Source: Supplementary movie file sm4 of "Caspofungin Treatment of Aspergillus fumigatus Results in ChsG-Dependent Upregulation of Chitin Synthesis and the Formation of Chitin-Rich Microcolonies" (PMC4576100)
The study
The authors treat the mould Aspergillus fumigatus with caspofungin, a drug that blocks synthesis of the cell wall polymer β-1,3-glucan, and ask how cell wall chitin and chitin synthase enzymes affect the response.

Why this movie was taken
It appears to belong to the live-imaging experiments, in which spores were trapped in a microfluidic chamber, grown in Sabouraud dextrose broth and perfused with caspofungin (32 µg/ml in the methods). The strain is probably wild type. The supplied caption does not say whether this run included calcium chloride plus calcofluor white pretreatment, a drug-free period, or added nikkomycin Z (a chitin synthase inhibitor), nor when the drug was added relative to the frames. Single fluorescence panel; blue is most likely calcofluor white, which stains chitin. Frame interval and total time are not given; no clock is visible in the two frames seen. Scale bar 100 µm.

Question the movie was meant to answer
How do the growth, shape and chitin staining of hyphae change over time, and where, when the fungus is perfused with caspofungin?

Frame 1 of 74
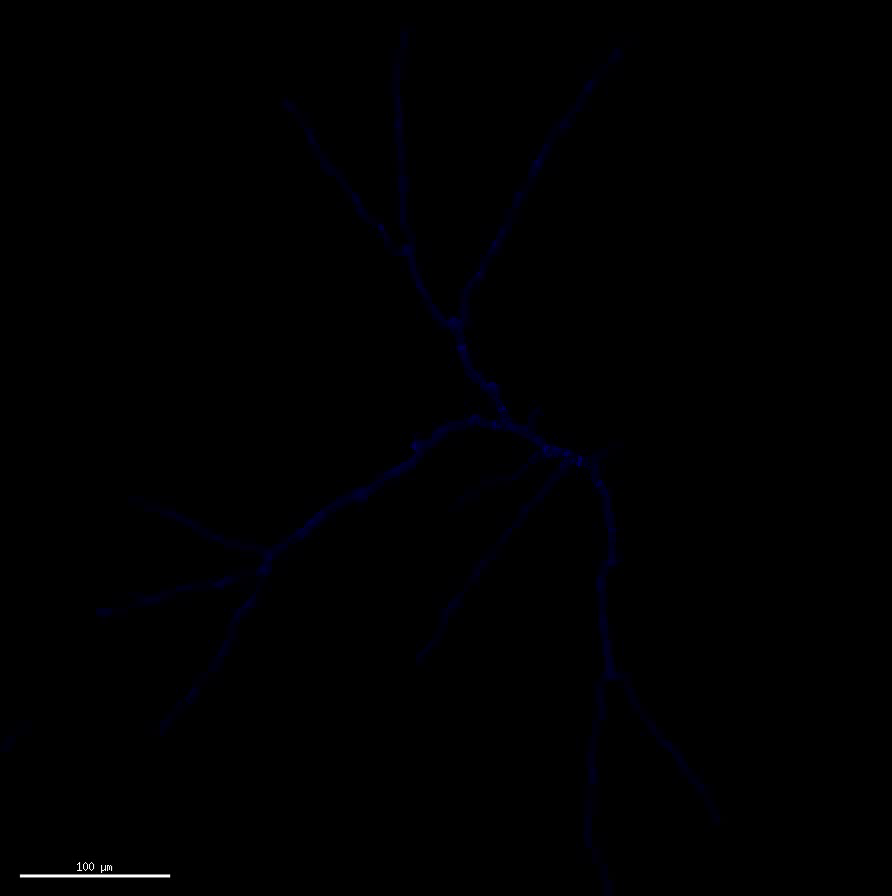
A young mycelium of *Aspergillus fumigatus* has spread over more than half a millimetre, probably from one spore or a small cluster near its thick central axis. Each hypha is a walled tube that lengthens only at its tip. In filamentous fungi generally, vesicles feed that apex with wall-building enzymes: glucan synthase makes β-1,3-glucan and chitin synthases make chitin, and the two polymers cross-link into a wall that holds turgor as it stiffens behind the tip. Lateral branches set up new apices. Caspofungin blocks glucan synthase, so the experiment asks whether tips burst or stall, and whether extra chitin, presumably reported here by calcofluor white, lets growth continue.

For now the colony has the form of normal polarised growth: long, slender, fairly straight branches, with no obvious ballooned tips or dense short branching. Short stubs on the central axis are probably young laterals. Staining is very weak overall, strongest in the older trunk and fading toward several tips, which fits a thicker, more mature wall there, though dye exposure could contribute. Brighter spots along hyphae and at forks may be septa, but the resolution cannot settle this. One frame cannot show whether tips are extending or whether drug has already arrived.

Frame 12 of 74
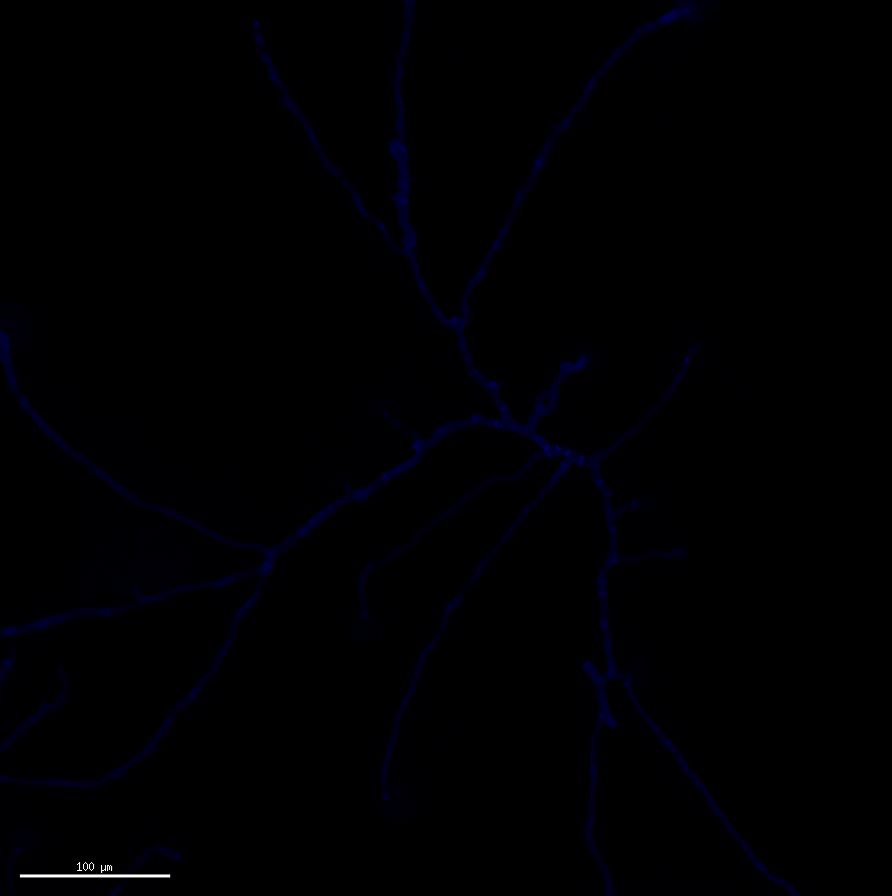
The colony goes from rapid tip growth to arrest with many tips bursting, then begins thick regrowth far behind them. Between frames 1 and 3 apices gain roughly 60 to 100 µm. The upper ones that stay in view stop by frame 3 and most others by about 4 to 5. The trunk stubs prove to be young laterals: most elongate briefly, while one beside the thick axis stays short, knobbly and swollen.

Caspofungin has probably arrived, leaving apices without enough new β-1,3-glucan. Faint haze appears around several stalled tips and persists. The companion transmitted-light movie of this field (sm3) shows granular clouds at the same places between frames 3 and 6, including the knobbly lateral's tip at frame 5, so these tips rupture and spill their contents. Calcofluor also reveals such debris in other echinocandin-treated colonies (PMC3334906).

From about frames 8 to 12, broad, strongly stained segments appear near the upper fork and beside the lower one, and both push blunt outgrowths sideways. Surviving subapical compartments are therefore regrowing, as known for this fungus, whose new tips emerge behind blocked septa and grow into or around lysed compartments (PMC11069582). Their strong staining fits chitin-rich walls.

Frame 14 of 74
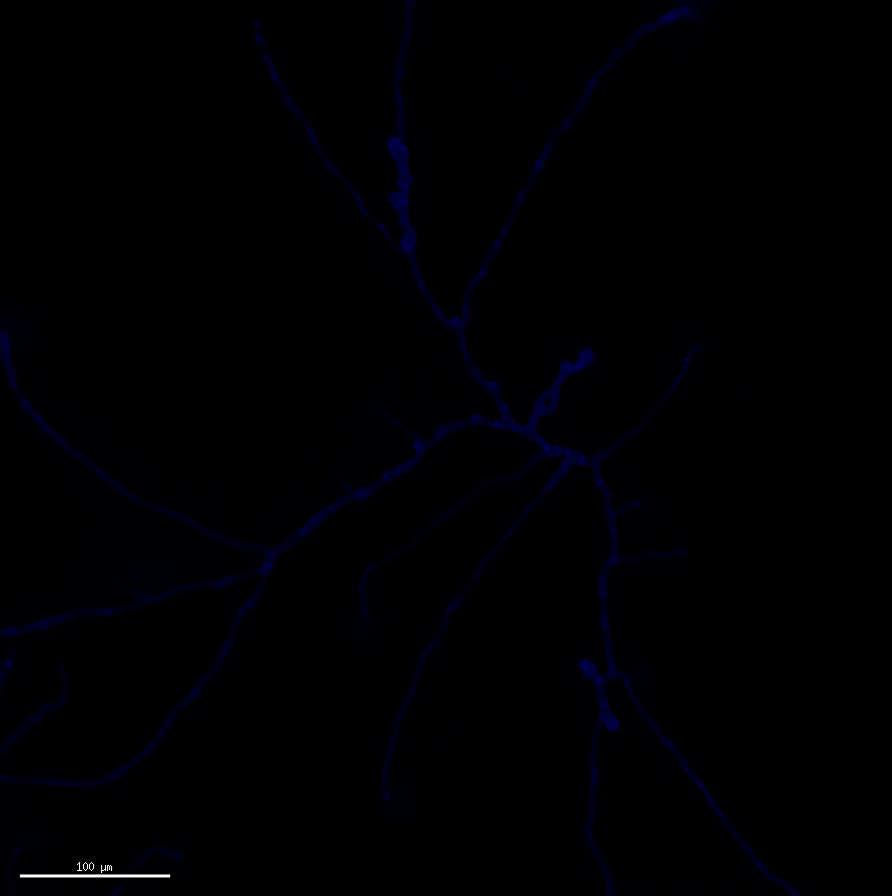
The few surviving compartments keep growing, but slowly and with poor control of shape, while the original apices stay arrested. The upper segment's distal end has swollen and bulges out beside the parent hypha, and the bumps along its flank are more distinct. That outward growth makes wall thickening alone an unlikely explanation there. The segment beside the lower fork broadens at both ends and each end gains about 3 µm; the upper end starts to form a second lobe.

The knobbly lateral on the central axis is also active again, although its first tip had ruptured: a new tip advances about 6 µm, rounds into a bulb and stains more strongly. Recovery by resuscitation of the burst compartment or by a new hypha growing inside it is known in this species under caspofungin (PMC12884456), and this movie cannot tell them apart. The base of one long hypha near the axis is also becoming thicker and more strongly stained.

Tips gaining only a few micrometres while widening suggest that new wall yields to turgor over a broad area, as expected when β-1,3-glucan is scarce. Strong calcofluor staining at these sites fits chitin-rich compensatory wall, although the dye may also simply penetrate new wall better.

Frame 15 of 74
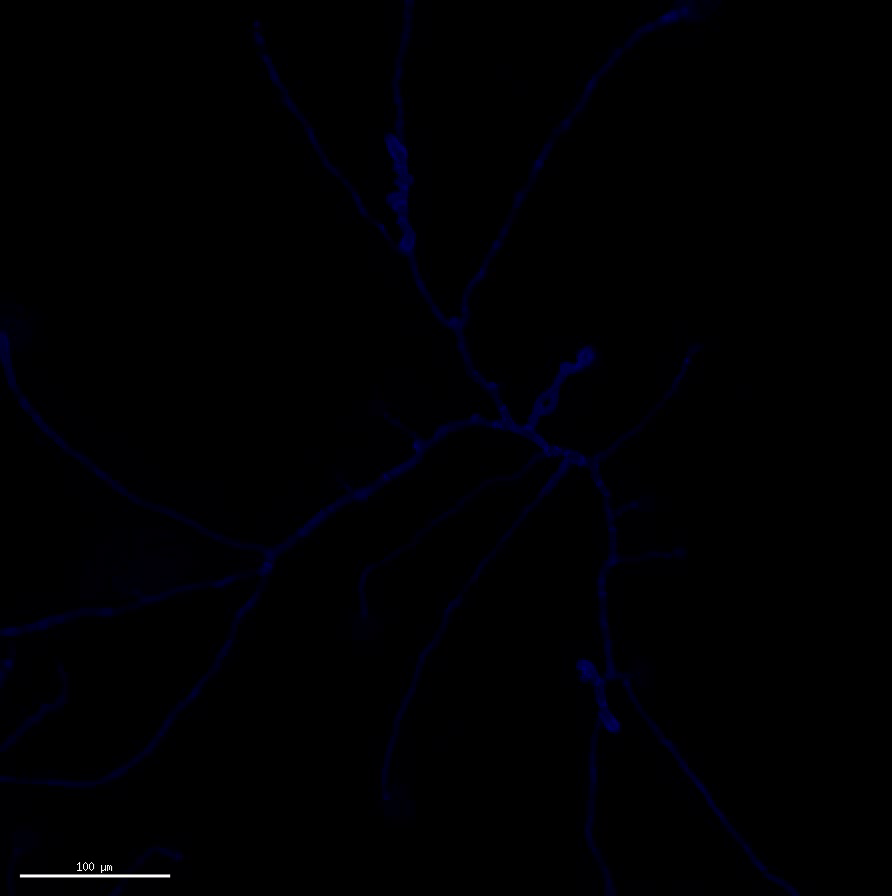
Growth stays confined to the few surviving compartments, and it goes into lobes and girth rather than long extension. The distal end of the upper segment widens a little and pushes perhaps 2 to 3 µm further out beside its parent hypha. The terminal bulb of the knobbly lateral advances only about 1 µm but looks slightly fuller. Both swellings show a stained rim around a dimmer interior, as expected if calcofluor labels the wall of an inflated compartment rather than its cytoplasm. An intact rounded outline suggests that these compartments still hold turgor, with chitin probably helping to bear the load while β-1,3-glucan is scarce.

The segment beside the lower fork gains about 15% in area, mostly as a second lobe that makes its upper end two-lobed. One compartment thus already splits its growth between two tips. The older ring-like swelling nearer the axis keeps its size, so its wall has probably stiffened, and the long hyphae's original apices remain arrested. One frame step cannot show whether the swollen ends will regain polarity or burst.

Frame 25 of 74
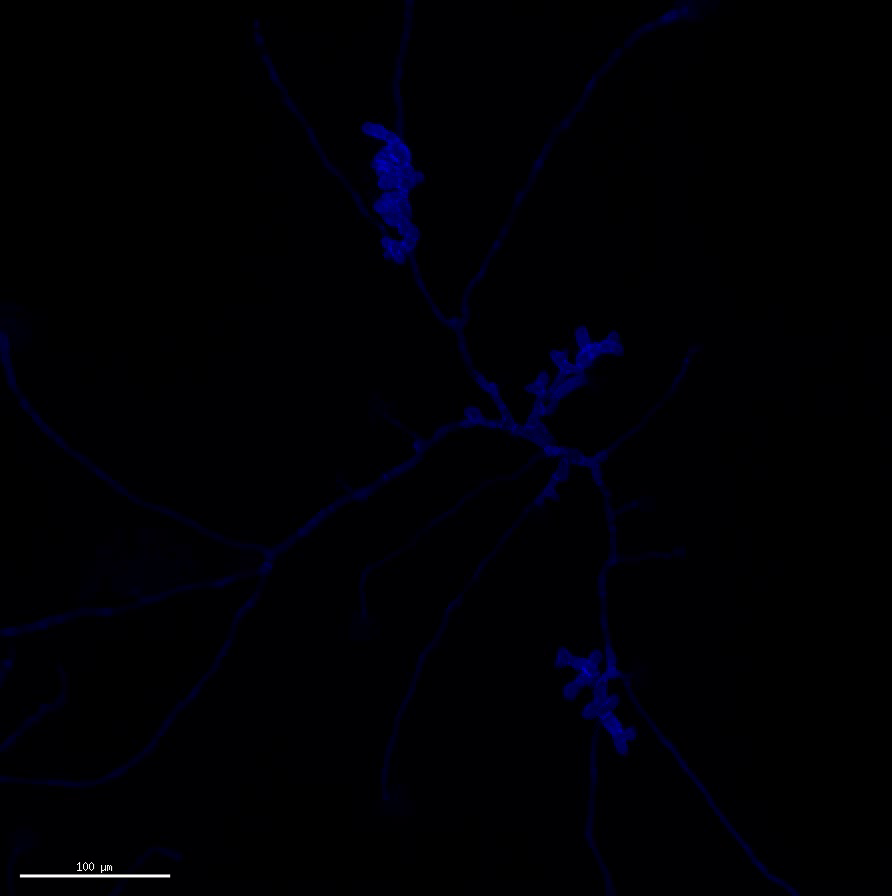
The surviving compartments have regained some polarity, but they cannot hold it at one apex, so each is becoming a compact, coral-like cluster of short, thick branches. Branching and widening proceed together from the start: the upper end of the segment beside the lower fork is clearly two-lobed by about frame 18, while its lower end extends as one blunt finger until it too forks near frame 25. The upper segment extends a finger about 20 µm long, buds along its flank and grows a hooked lower end. The knobbly lateral's terminal bulb forks into blunt arms and its flank bumps become side branches. New lobes grow over its ring-like swelling, which itself keeps its size.

Probably weak, glucan-poor apices stall or widen, and secretion shifts to new sites; compact, hyperbranched, chitin-rich colonies are typical of caspofungin-treated *A. fumigatus* (PMC11069582). Calcofluor staining strengthens here, consistent with chitin-rich walls, though overlapping branches add signal.

New outgrowths also appear at the base of a long hypha by about frame 18 and on the central axis from about frame 20, showing viable cytoplasm there. From about frame 20 a blunt, strongly stained tip also advances from the axis toward the upper fork. The original apices remain arrested.

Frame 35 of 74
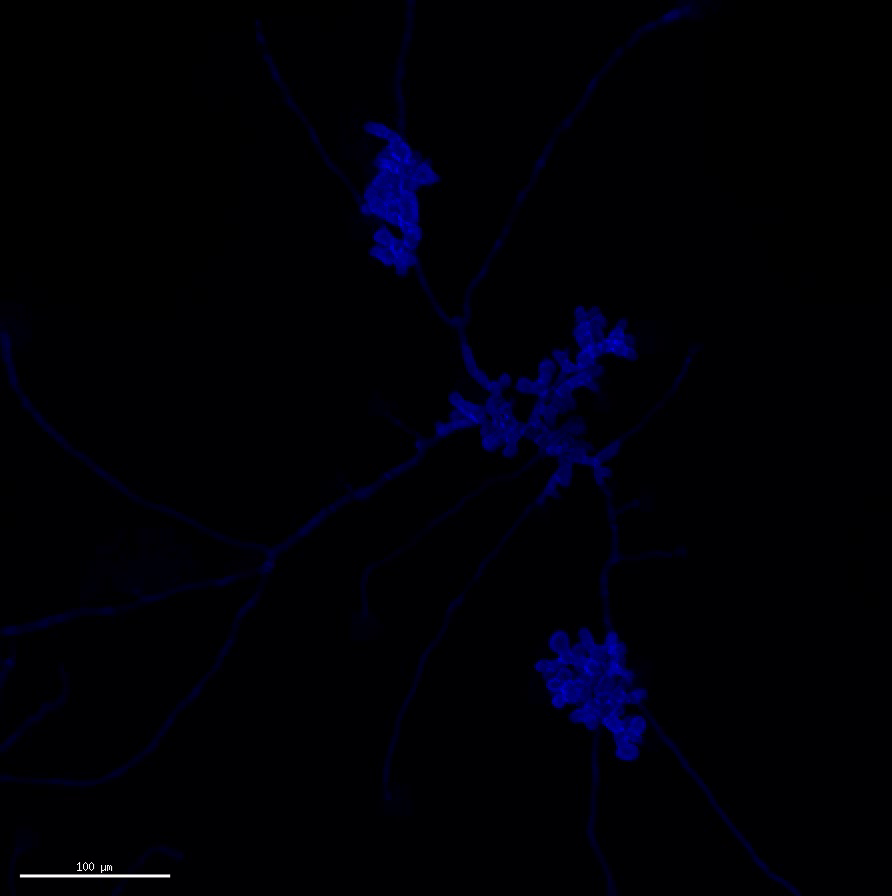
The surviving compartments now build mass by multiplying tips instead of sustaining a leading one, and some new tips are lost. The cluster beside the lower fork first mainly fattens its existing lobes, then from about frame 30 buds rapidly and fills in its gaps, becoming a rosette of rounded, strongly rimmed lobes. Its margin advances only about 5 to 15 µm. At frame 35 faint haze appears beside one flank, where the transmitted-light movie (sm3) shows a fresh granular cloud, and sm3 shows similar clouds beside the axis cluster from about frame 34. Individual lobes therefore still rupture while the cluster grows, which gives one concrete reason why growth keeps moving to new apices. The upper segment's long finger has stopped while its flanks and lower hook sprout lobes.

Regrowth also spreads along the central axis: from about frame 30 its left part produces a dense new cluster, and short branches form by the right fork. A blunt-tipped tube pushes along the hypha toward the upper fork by roughly 3 µm per frame and is close to it by frame 35. Its advancing, rounded end shows growth, not wall thickening alone. Several trunk compartments must therefore be alive, probably sealed off by plugged septa, as known for echinocandin-treated *A. fumigatus* (PMC11069582).

Strong calcofluor staining follows the new growth, consistent with chitin-rich walls, though stacked lobes add signal. The original apices remain arrested.

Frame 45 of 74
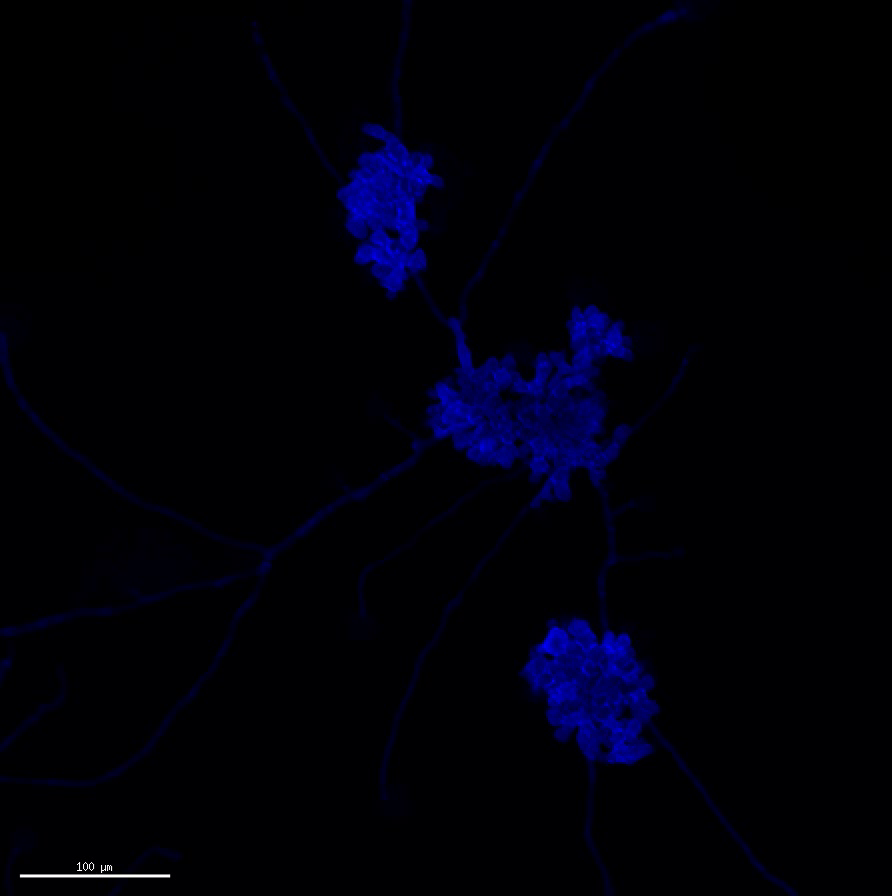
The surviving compartments keep adding short, blunt branches, and the most active growth has moved to the central axis. Its left cluster enlarges quickly after about frame 40 and meets the right-hand growth by frame 45, while the terminal cluster of the knobbly lateral barely expands. The dimmer, smoother interior of the right part probably contains lobes above or below focus, so the flat outline underestimates growth there.

Between the axis and the upper fork, the regrowing tube reaches the fork by about frames 36 to 40 and then widens and stains more strongly there without passing it. This stretch is a living compartment, growing inside the old hypha or along it; the resolution does not separate those two.

The upper cluster spreads about 15 µm sideways and downward, but its finger stays stopped. The lower rosette both fills gaps and moves its upper and side margins out by about 8 µm; one marginal lobe swells with a bright calcofluor rim, so its chitin-rich wall still seems to yield to turgor. Granular clouds still lie beside the clusters in the transmitted-light movie (sm3), a sign that single lobes have ruptured, although no whole cluster collapses. The original long apices remain arrested: biomass recovers without exploratory growth.

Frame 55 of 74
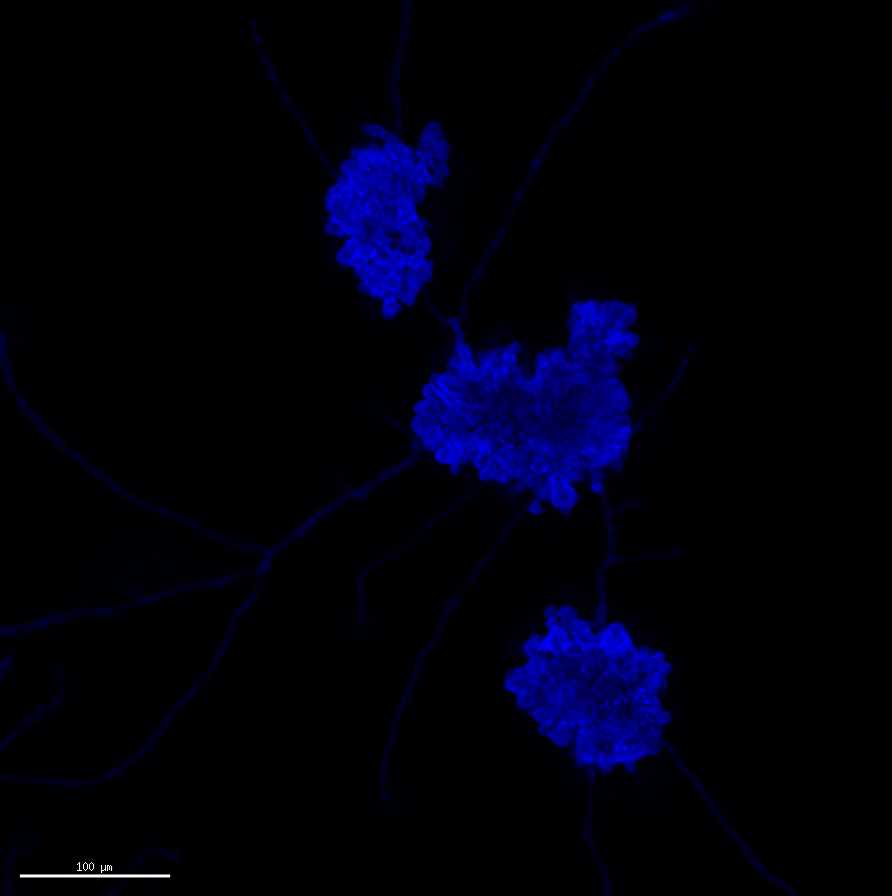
The surviving compartments keep multiplying blunt tips, now mostly at the cluster margins, so each cluster expands as a compact front instead of sending out leading hyphae. The axis clusters fuse into one mass that widens by about 10 µm on the left and 15 to 20 µm on the right, overgrowing the short branches by the right fork. The knobbly lateral's terminal cluster, nearly static before, fills out again. The upper cluster closes its gap and, mainly after frame 50, extends a blunt lobe beside its stalled finger. The lower rosette spreads about 10 µm on most sides.

At frames 49 to 51 faint haze spreads below the rosette, matching broad granular clouds in the transmitted-light movie (sm3), and clouds also edge the other clusters. Marginal lobes are therefore still bursting, yet their neighbours take over, which fits apices that repeatedly fail and branch. Repeated tip lysis alongside compact growth is known under caspofungin (PMC11069582).

Calcofluor staining rises by about a quarter in lobes already present at frame 45, consistent with continued chitin deposition, though overlap adds signal; the dim centre may be out of focus or poorly reached by dye. The regrown tube toward the upper fork does not pass the fork, but small bumps appear along its flank. The original apices stay arrested.

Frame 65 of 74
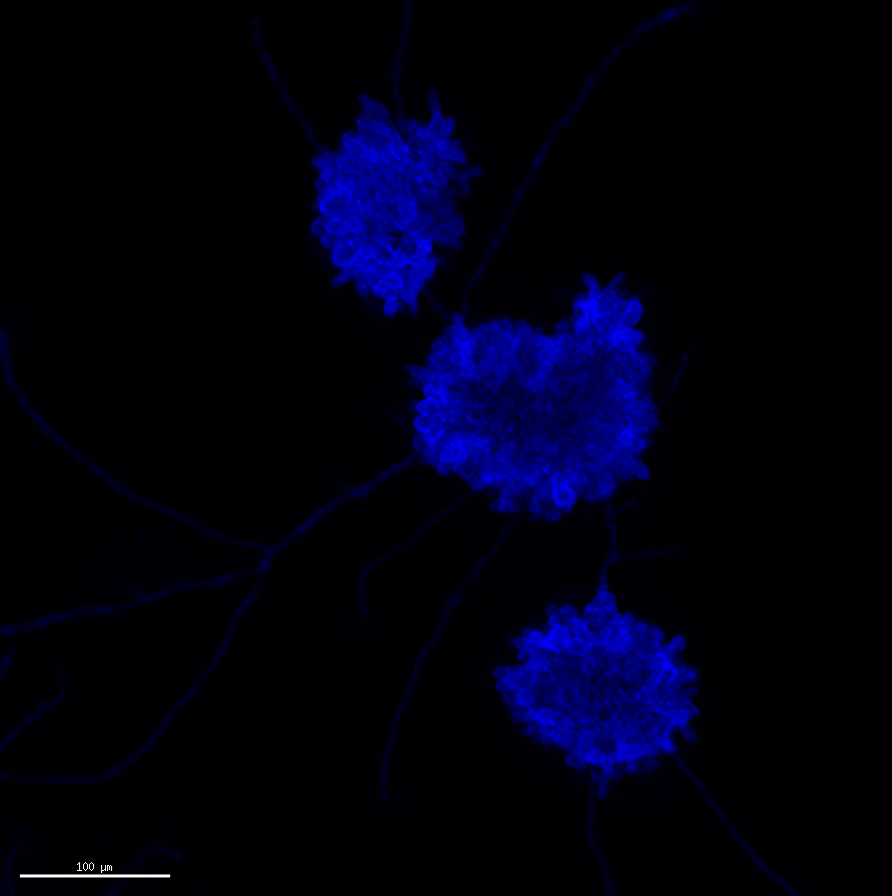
The surviving compartments still expand as compact clusters, but from about frame 60 many marginal branches become narrower and more pointed, so some apices now focus growth better than the blunt lobes did. The knobbly lateral's end, the top of the upper cluster and the lower pole of the bottom rosette put out tapered tips 10 to 20 µm long. The rosette's upper pole is different: small lobes bud along the old parent hypha there, so a further trunk compartment is joining in, not one free tip elongating. The better focus could reflect partly restored β-1,3-glucan synthesis or a stronger chitin-based wall; without the drug schedule, the movie cannot separate tolerance from drug removal.

Growth is uneven: the axis mass spreads about 15 to 20 µm upward and rightward but little elsewhere, and the upper cluster fills its right flank while its lower end stays put. That new flank stains more weakly than older lobes. Across all clusters, newly covered area is about 10% dimmer than older lobes, whereas the two matched in the preceding intervals. Less chitin, less dye or defocus could explain it, so strong calcofluor does not mark all new growth. Lobes widen the regrown stretch by the upper fork and fill the space around it. The original apices remain arrested.

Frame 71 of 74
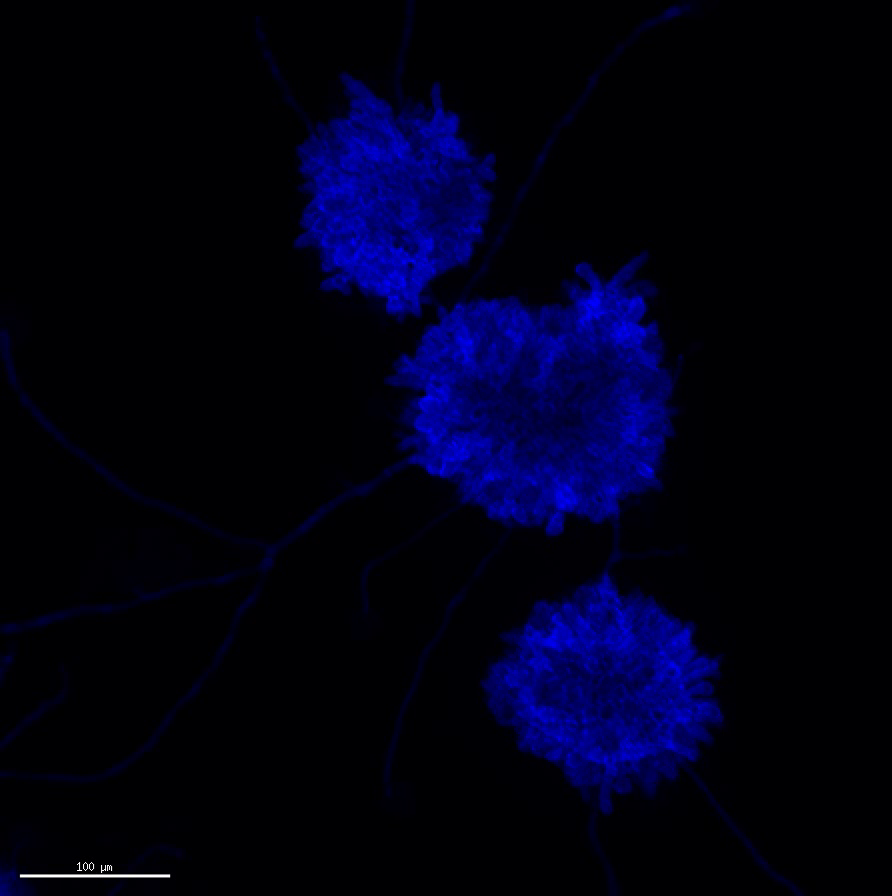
The surviving compartments expand faster, the stained area gaining about 2,000 µm² per frame at first and nearly 3,000 by the end, and some apices are better focused. At the knobbly lateral's end two slender branches diverge: one stops by about frame 68 with a rounded tip, while the other keeps its shape and gains about 25 µm. At least one tip thus sustains elongation for several frames, though far more slowly than the original hyphae. The lower rosette becomes a wheel of radial branches, advancing about 10 to 15 µm mainly rightward and downward. The upper cluster spreads similarly on both flanks and at its top, while its lower end stays put.

Improving polarity suggests the apical wall is holding turgor better, but newly spread margins stain about 15% less strongly than older lobes, which does not point to chitin enrichment as the only reason; restored glucan synthesis, limited dye or defocus remain possible.

The axis mass now engulfs the upper fork region. On its lower margin a ballooned lobe fills in evenly while a blunt branch grows out beside it from about frame 66; no granular cloud appears there in the transmitted-light movie (sm3), so bursting is unlikely. From about frame 68 another dense, strongly stained growth enters from one corner of the field, along a hypha whose tip had burst earlier. The original apices remain arrested.

